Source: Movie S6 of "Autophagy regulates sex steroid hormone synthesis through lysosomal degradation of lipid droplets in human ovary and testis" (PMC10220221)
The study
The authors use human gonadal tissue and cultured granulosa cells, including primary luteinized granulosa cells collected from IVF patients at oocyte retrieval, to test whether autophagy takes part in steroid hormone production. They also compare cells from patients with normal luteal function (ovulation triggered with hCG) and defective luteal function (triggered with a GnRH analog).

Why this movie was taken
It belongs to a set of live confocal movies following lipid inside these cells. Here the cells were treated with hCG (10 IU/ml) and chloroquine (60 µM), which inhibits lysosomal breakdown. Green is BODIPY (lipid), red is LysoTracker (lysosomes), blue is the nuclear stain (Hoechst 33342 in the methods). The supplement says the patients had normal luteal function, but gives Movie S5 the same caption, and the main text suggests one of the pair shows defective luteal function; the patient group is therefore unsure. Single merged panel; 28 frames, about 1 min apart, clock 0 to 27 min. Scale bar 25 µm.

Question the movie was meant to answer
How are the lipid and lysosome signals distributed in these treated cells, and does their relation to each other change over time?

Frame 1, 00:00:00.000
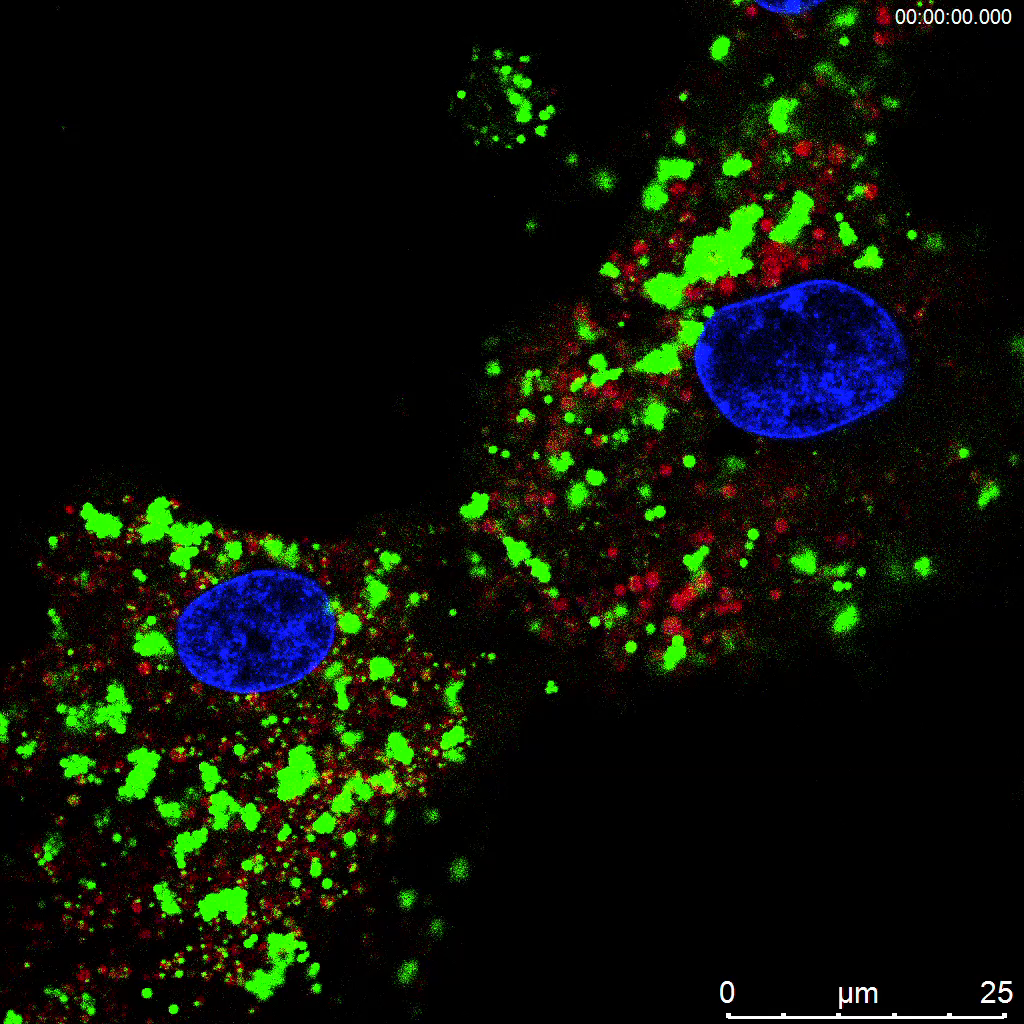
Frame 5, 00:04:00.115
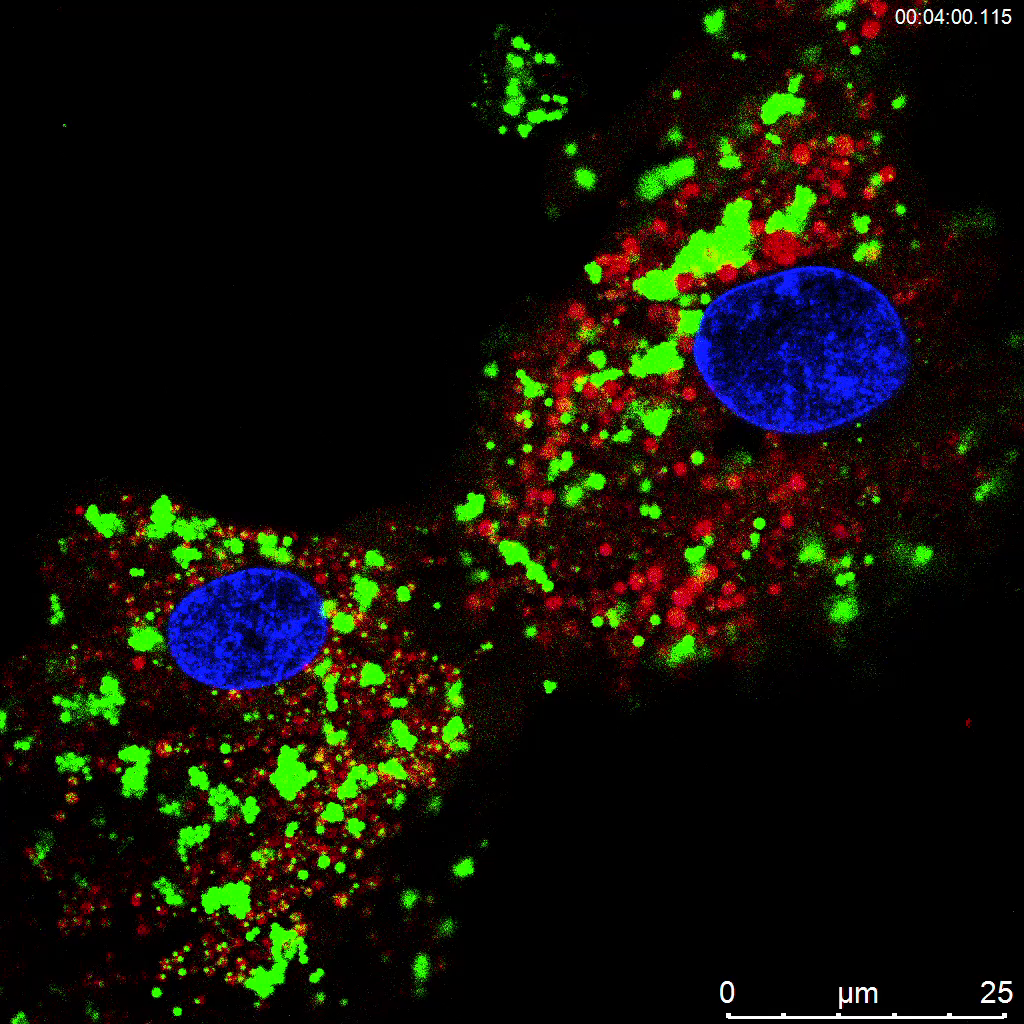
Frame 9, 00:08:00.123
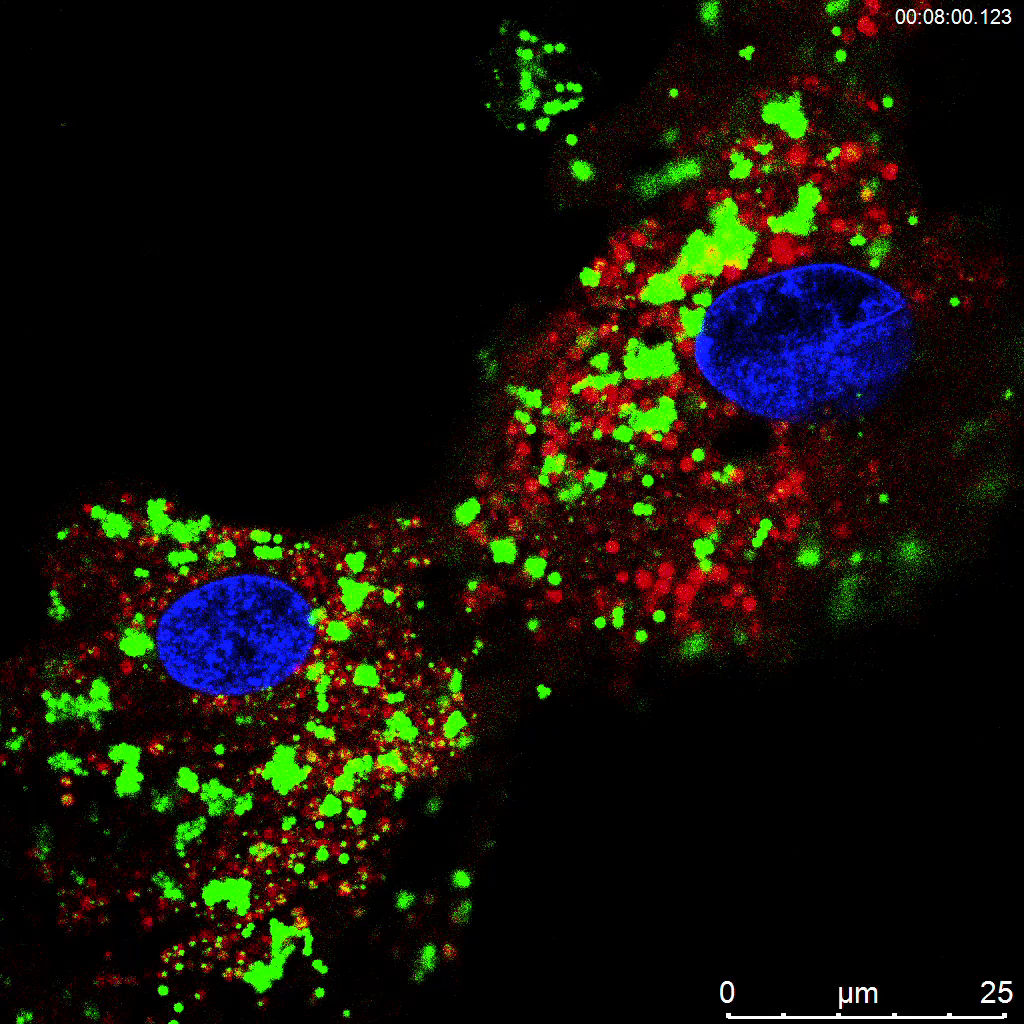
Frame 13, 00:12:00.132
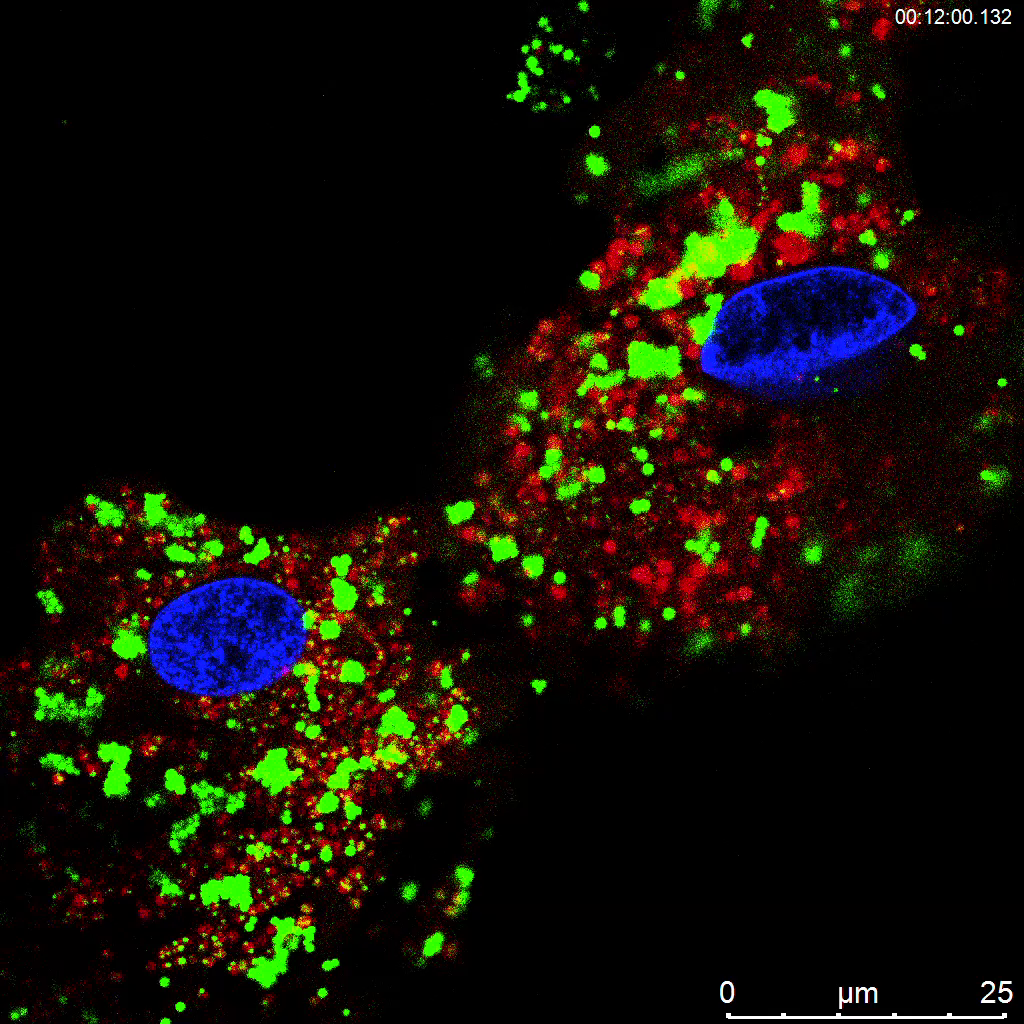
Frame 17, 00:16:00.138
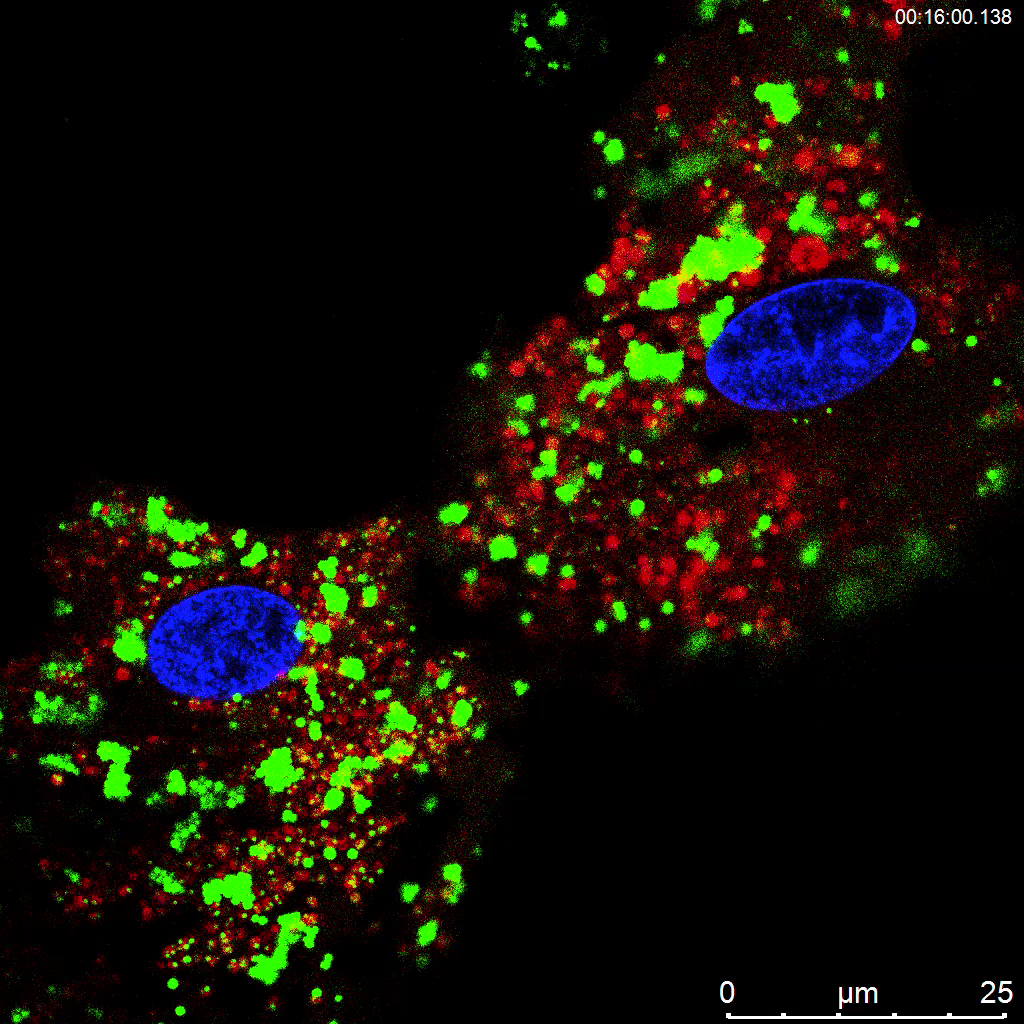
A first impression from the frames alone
Neighbouring cells under the same treatment keep two different lysosome–lipid arrangements. Frames: the larger-nucleus cell keeps round lysosomes about 1–1.5 µm wide, lying mostly beside lipid. The neighbour keeps much finer, scattered lysosomes, many carrying BODIPY from the first frame. Neither converts to the other state in 27 min, even though both cells move and change shape. Knowledge: luteinized granulosa preparations are mixed in maturity, and chloroquine can swell lysosomes. Inference: the cells may differ in lipophagic flux, chloroquine accumulation or luteinization state. An average over the field would hide two populations, which matters because the study compares patient groups.

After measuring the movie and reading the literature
Two adjacent cells hold lipid and lysosomes differently
In one pair of touching human ovarian cells given the same drug, one has mostly smaller acidic compartments that coincide with lipid dye more often than in its neighbour, where more of them are large; the overlap gap lasts 27 minutes, its cause is untested, and the paper's figure shows only the first cell.

The tests that would settle the cause cannot be run here: height-matched stacks, many cells, an untreated match and identity markers. What follows describes one pair of cells in one of six movies.

Two touching luteinized granulosa cells, given hCG and chloroquine, differ in how acidic vesicles meet lipid. I compared BODIPY overlap with lysosome masks shifted inside the same cell. The lower-left cell stood 1.6 to 1.9 times above its shifts and the larger-nucleus cell at 0.86 to 1.04, separate in 28 of 28 frames at three thresholds. A second test, on lysosome centres, kept the order but put the larger-nucleus cell modestly above chance in 4 of 5 frames. So its lysosomes associate less with lipid; a complete lack of association is not shown.

Size differs more weakly. Bright lysosomes of at least 1 µm made up 36-46% in the larger-nucleus cell and 10-20% in its neighbour in 5 of 5 frames, but the distributions overlap, the medians meet by the last frame, and counting faint spots too removes the difference. Size alone does not explain overlap: above 1 µm, the neighbour's lysosomes were more often lipid-positive in 5 of 5 frames; at 0.6-1.0 µm clearly in 4 of 5; below 0.6 µm the gap was smaller.

Focus remains a live rival. The larger nucleus shows changing sections without its cell's overlap approaching the neighbour's, but small lipid spots in that cell were wider early on.

The combined pattern repeats in none of the other movies examined. In S1, 2 of 6 cells were clearly above chance and 2 at chance, without size differences. In S5, named as the same treatment, overlap was split at frame 1 but raised in all four cells by frame 10. Variable overlap between neighbours therefore looks ordinary and can be brief. Two populations are not shown.

Supplementary Figure 6 uses a crop of this movie as its 'defective luteal function' example, showing only the lower-left cell. The figure thus conflicts with the movie caption 'normal', and one cell stands for two. The omitted cell has the lower overlap, so the crop does not exaggerate the paper's claim; it leaves the spread unseen. The late rise in raw overlap did not survive shift correction here.

The nearest paper I opened is the source itself; what is left as new is the measured difference between these two cells. Drug load, lipophagy, maturity and cell type are untested causes. This is a modest case of ordinary cell-to-cell variation.

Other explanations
1. Section height or cell thickness, about 20%. For: single plane; hazy, blurred lipid in R; wider green puncta early; dim R_right behaves differently. Against: the overlap gap persists in 28 of 28 frames while R's nuclear section changes; large lysosomes look sharp by eye. Not excluded without stacks.
2. Different cell type or maturity, about 15%. For: larger nucleus in R; follicular aspirates can be mixed (established knowledge). Against: both cells are lipid-laden (by eye). Untested, no marker.
3. Unresolved coincidence of crowded fine lysosomes and droplets, about 25% as a contributor to L's overlap, not exclusive of the others. For: L has 280-351 small green spots, R 130-169. Against: shifts keep that density and still give about half the hits; the >1 µm class differs in 5 of 5 frames.
4. Display bleed-through or dye photoconversion, under 5%. Against: both cells share each frame, and most of R's >1 µm lysosomes lack green.

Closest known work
Nearest opened: PMC10220221 (source): same movie, dyes and cell L; it gives group averages and omits R. New here: the L versus R measurement only. PMC12623025 (opened in passages): cultured human granulosa cells differ in luteinization by follicle stage, with lipid droplets as a sign; compares sources, not neighbours; no lysosome measurement in those passages. PMC12005428 (opened): the authors' own summary of the same work; no neighbour comparison in the passage returned. Not opened, openings of abstracts only: PMC3125200 (chloroquine dilates lysosomes and lipid accumulates, ARPE-19), PMC7957661 (chloroquine and lipids in endothelium), PMC9148094 (LysoTracker brighter in dysmature human cumulus cells), PMC7921800 (FSH, autophagy and droplet loss in pig granulosa cells). Seven searches returned no paired-neighbour report in human granulosa cells, which is not proof of absence.

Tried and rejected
Checks returned no output and were rerun lighter (17, 32). All-spot median size does not show R larger; faint spots at the smallest scale probably dominate it, so a relative brightness cut was used. This choice favours the size claim and is stated as such. Pearson r was weak (L 0.13-0.19 vs shifted 0.02-0.07; R -0.02 to 0.03). My first wording, that R is at chance, is withdrawn as a general claim because the spot test puts R above chance in 4 of 5 frames. Raw overlap rises late (L 0.23 to 0.28, R 0.10 to 0.15), but the shift-corrected ratio does not rise at thresholds 35 and 50 (at 80 the correlation with time is weak, 0.12 and 0.21), so a real gain over time is not shown. The third, late-entering cell has 21-29 spots, too few to class.

